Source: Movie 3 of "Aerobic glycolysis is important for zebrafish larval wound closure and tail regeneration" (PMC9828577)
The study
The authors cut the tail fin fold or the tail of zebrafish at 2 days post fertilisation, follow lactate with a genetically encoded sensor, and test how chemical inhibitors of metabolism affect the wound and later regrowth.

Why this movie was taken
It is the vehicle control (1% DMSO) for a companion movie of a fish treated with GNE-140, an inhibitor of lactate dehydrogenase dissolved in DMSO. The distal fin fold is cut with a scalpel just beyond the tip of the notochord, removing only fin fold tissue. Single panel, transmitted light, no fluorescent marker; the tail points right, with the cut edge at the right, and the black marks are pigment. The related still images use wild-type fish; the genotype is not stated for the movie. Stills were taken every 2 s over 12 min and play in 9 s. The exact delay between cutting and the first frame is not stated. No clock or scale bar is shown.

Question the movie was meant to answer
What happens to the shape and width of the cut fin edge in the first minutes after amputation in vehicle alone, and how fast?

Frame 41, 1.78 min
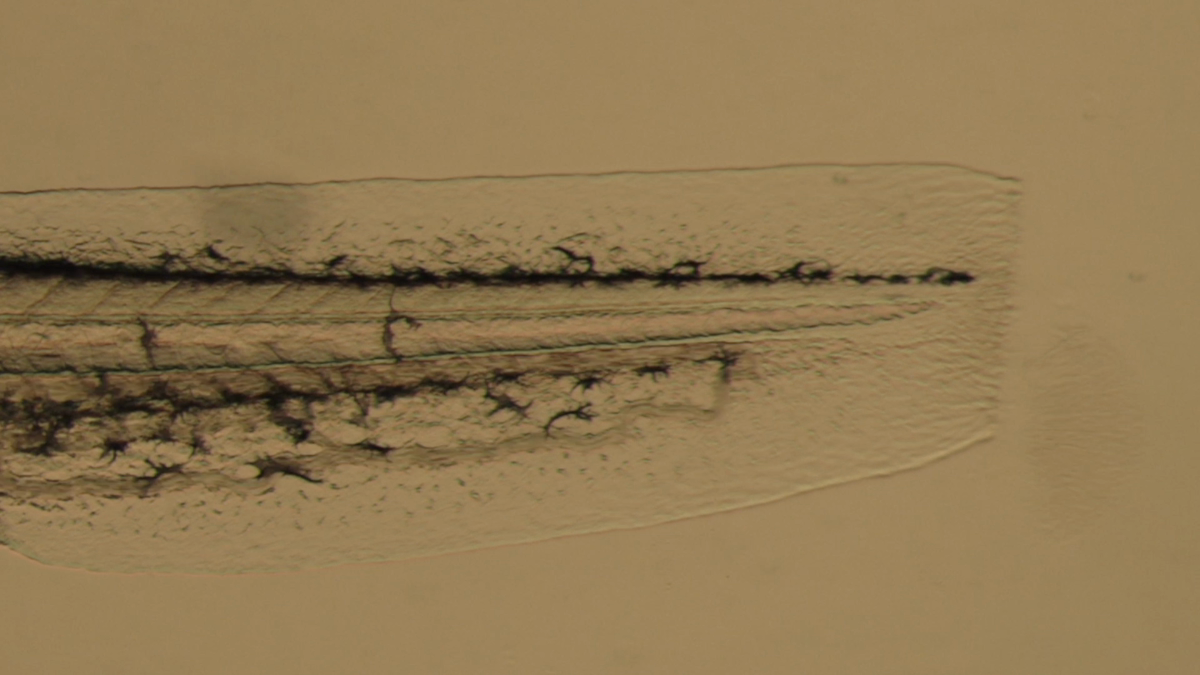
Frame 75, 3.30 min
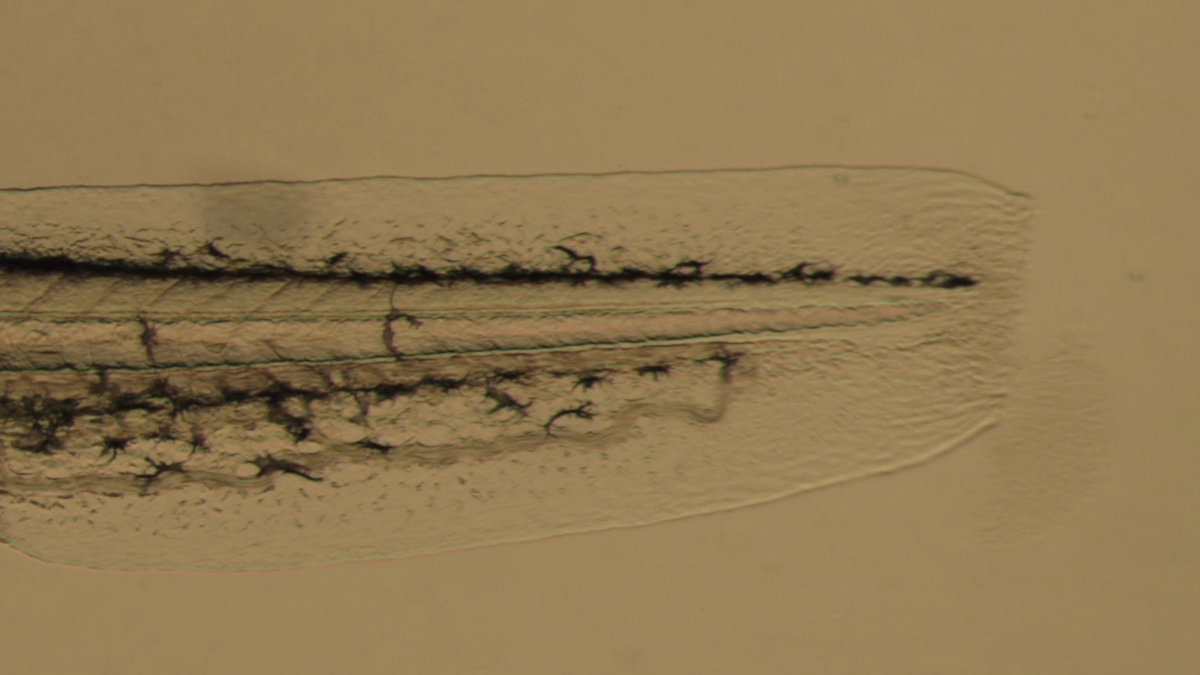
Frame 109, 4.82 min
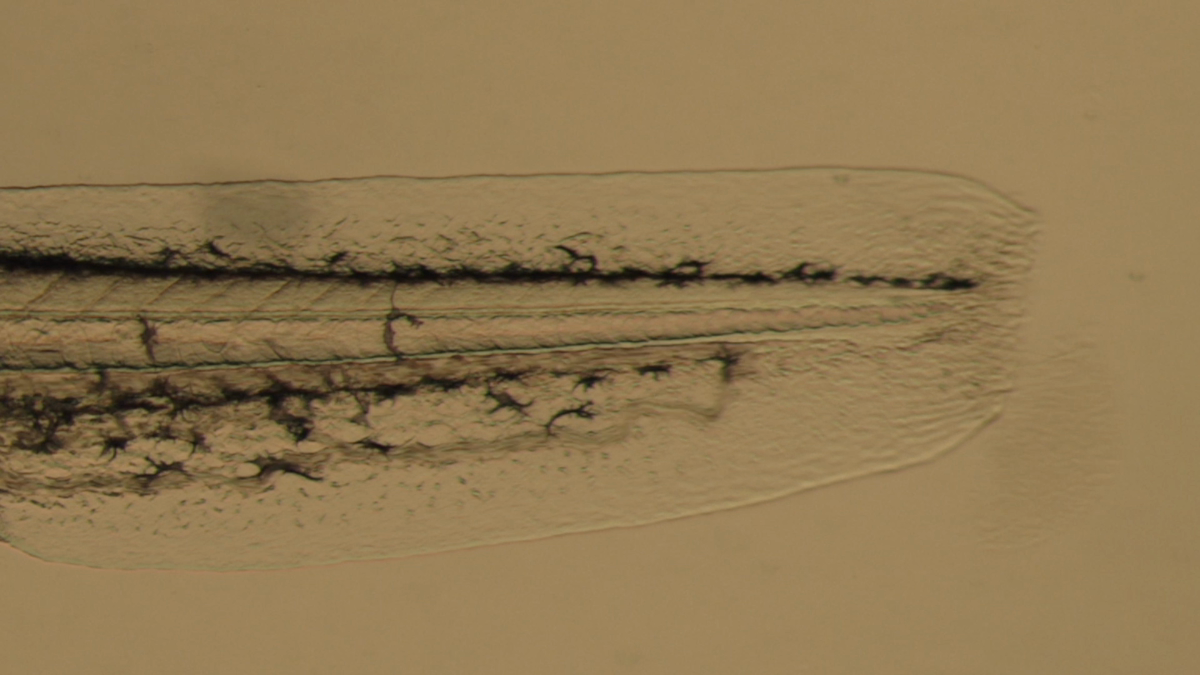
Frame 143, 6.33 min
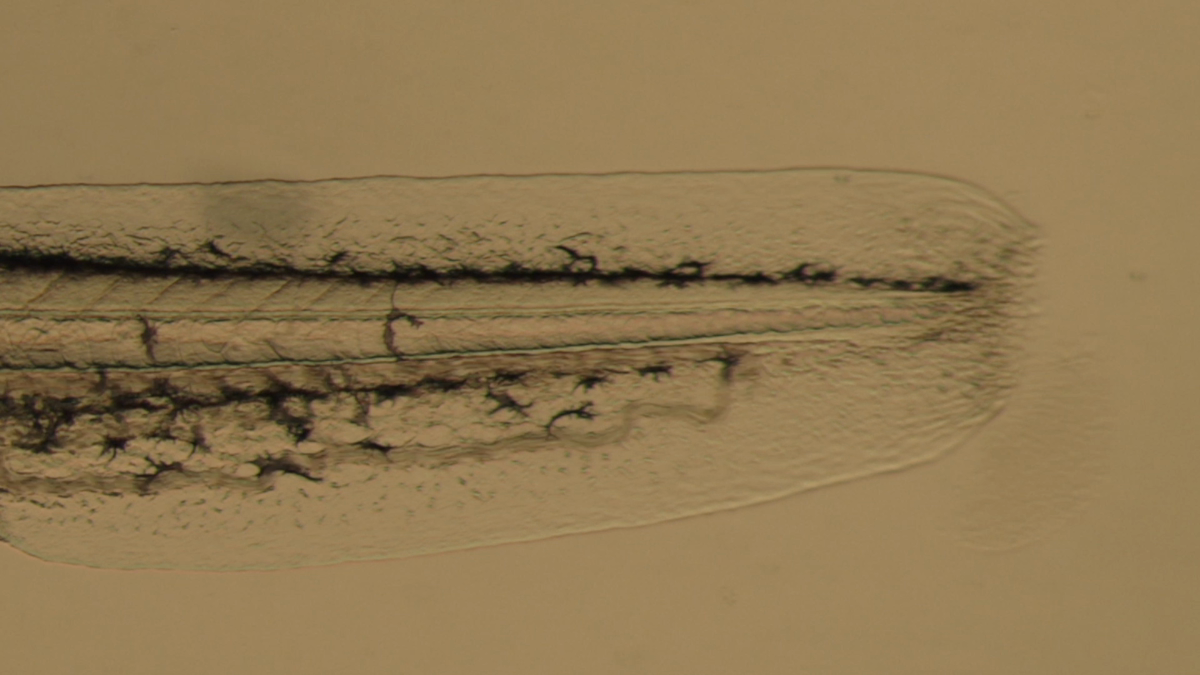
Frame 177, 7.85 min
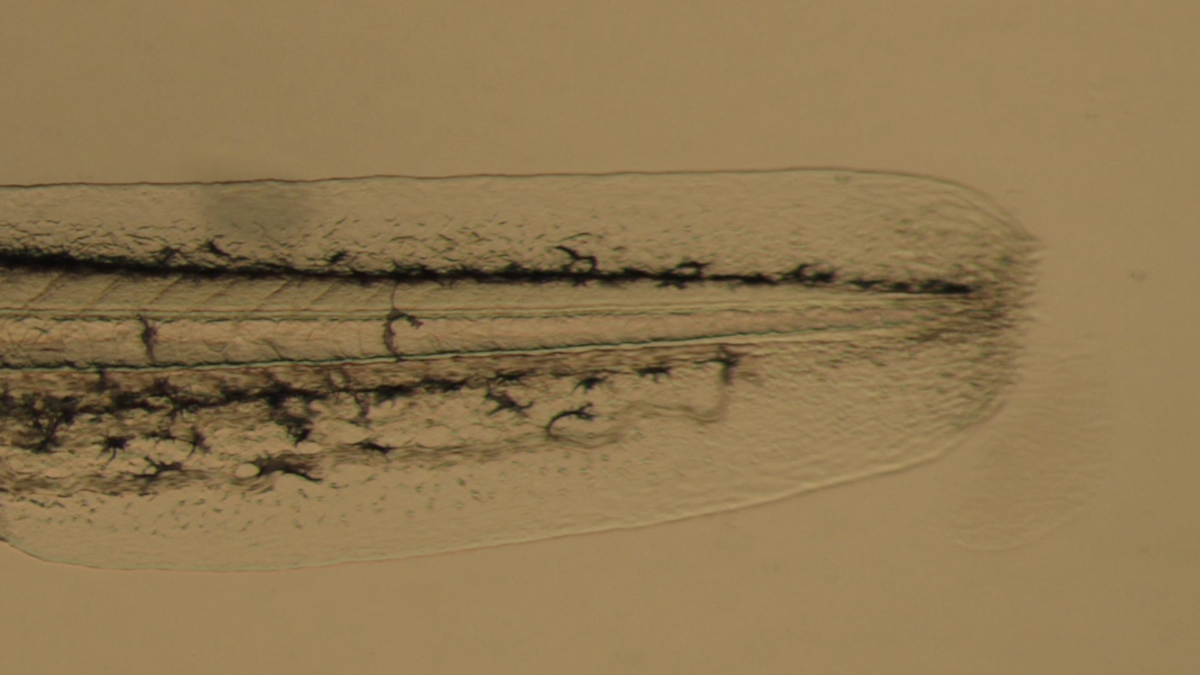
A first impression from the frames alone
The wound edge loses about 45% of its width without retreating, and its middle bulges away from the body. Seen: the corners converge strongly, but the edge never approaches the notochord. The dorsal and middle edge moves slightly farther beyond the last dorsal melanophores, mostly between about 1.8 and 6 min, and the ventral half later bows outward. Known: an actomyosin cable can shorten a margin, but a curved cable would also be expected to pull the edge toward the body. Inference: the narrowing is anisotropic. Actinotrichia running toward the margin may act as struts that resist shortening along the body axis, so compressed tissue is extruded distally. Epidermis spreading over the cut, or unfolding pleats, could give the same outward shift. The shift is small, and the last melanophores themselves move slightly relative to the vessel loop.

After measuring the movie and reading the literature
Cut fish fin narrows without pulling back
In the minutes after the tip of a young zebrafish's tail fin is cut off, the cut edge shortens to about half its length, yet instead of being pulled toward the body it ends up slightly farther out.

First, what could not be tested. Deciding why the edge fails to retreat needs labelled cells, labelled fibres, tissue thickness and fish without actinotrichia. The one test possible here, axial strain behind the edge, did not give a robust answer.

When the fin fold is cut, the margin draws together. A contracting cable on a curved edge might also be expected to pull the edge toward the body. The first reader saw that it does not, and the pixels agree. I registered each movie to trunk pigment. In the vehicle movie the margin shortened from about 285 to 147 px, typical of the paper's DMSO fish, which keep about 52% of their width. The dorsal and middle edge meanwhile moved 20-25 px outward, mostly between 1.8 and 6 min. Pigment near the tail tip did not follow it; it moved slightly the other way. Both corners moved outward too, so the whole edge shifts and the extra bulge is slight.

The outward shift occurs in 4 of 4 movies, one fish each: larger in the untreated and GNE-140 fish, transient in oxamate. Fig S3A pictures it as well, but I found no statement of it in the text. Bulging is not general: other controls are notched.

What moves? In the vehicle movie, tissue just behind the edge clearly shortens across the body (-13 to -18%). Its apparent 20% lengthening along the body vanishes when the outermost tracked column is left out. Synthetic warps show the tracker reads across-body strain well but underestimates axial strain by about 0.1. Lengthening is therefore neither shown nor excluded. In the untreated fish, fin tissue far behind the edge moves distally, 28 px laterally against 13 px on the axis. That resembles the epidermal movement toward tailfin wounds described by Kennard and Theriot. The vehicle fish shows no such broad flow, which speaks against making it universal.

The strut idea also meets a counterexample: the GNE-140 fish had narrowed only about 29% by the end, yet its edge advanced 37-51 px, further than the vehicle fish that narrowed by 48%. Different fish and a blurred edge weaken this comparison.

Conclusion: narrowing without retreat is real. Its simplest account is margin contraction, as in Mateus and colleagues, combined with known epidermal movement toward the wound. Flattening of a bent edge and fibre-guided extrusion remain open.

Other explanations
1. Actinotrichia as struts, squeezed tissue extruded distally (first reader). For: across-body shortening with no retreat; lengthwise ridges behind the edge. Against: axial lengthening is not robust in the main movie; advance does not scale with narrowing: GNE-140 narrowed 318 to 287 px (10%) by frame 143 and to 225 px (29%) by frame 265 (by eye) yet advanced 37-51 px, more than the vehicle fish with 48% narrowing. Its strip moved +12 to +20 px distally with axial strain of only 0.02-0.07 at frames 141-201, reaching 0.21 at 265. Fibres not identified. About 0.15 as main cause.
2. Epidermal movement toward the wound alone. For: Movie 1 flow; strip translation in GNE-140. Against: no flow far behind the edge in the main movie. About 0.3 as sole cause of the shift.
3. Unfolding of a bent cut edge, or release of pre-strain. For: soft focus dorsally at the start. Against: advance continues to about 6 min; Movie 1 edge is sharp from frame 3. Not excluded in the main movie; about 0.15.
4. Drift, flexing, magnification. Against: survives registration and local landmarks. Local out-of-plane tilt not excluded. About 0.05.
5. Fluid or debris halo taken for tissue. Possible in GNE-140 and early oxamate; unlikely in Movie 1. About 0.05.
The items overlap and the figures are not meant to sum to 1.

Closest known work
Nearest: PMC7721437 (Kennard and Theriot 2020; passages opened). Same: epidermis tracked moving toward tailfin wounds within minutes, whole-larva drift removed, transection compared with laceration. Differs: 3 dpf, mainly laceration; no passage read separates strain across and along the body or reports margin position.
PMC3527495 (Mateus 2012; passages opened). Same: 2 dpf fin fold, rapid contraction with actomyosin cable. Differs: no passage read reports outward shift of the edge in the first minutes.
PMC9828577 (source; keyword passages and figures opened): same narrowing; shift only pictured in Fig S3A.
PMC13120675, PMC7591588 (abstract listing only): actinotrichia as fin supports.
Left as new: a measurement that the edge moves outward while it narrows, in 4 fish (transiently in one).

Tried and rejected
Axial lengthening as a demonstrated fact: rejected after the column-dropping and synthetic-warp tests. Near-preservation of area: not claimed, since the main-movie outline swallowed the cut-off piece. In Movie 1, area beyond a fixed position rose 9% then returned to its start, with axial slippage contributing. Dense optical flow covered only two movies and was dominated by background. Movie 1 axial strain of +0.42 also depends on the columns used (+0.18 farther in). Oxamate axial strain is negative (-0.28 at frame 141) but rests on 14 points near debris; taken at face value it goes against lengthening. Advance in proportion to narrowing: came out against.

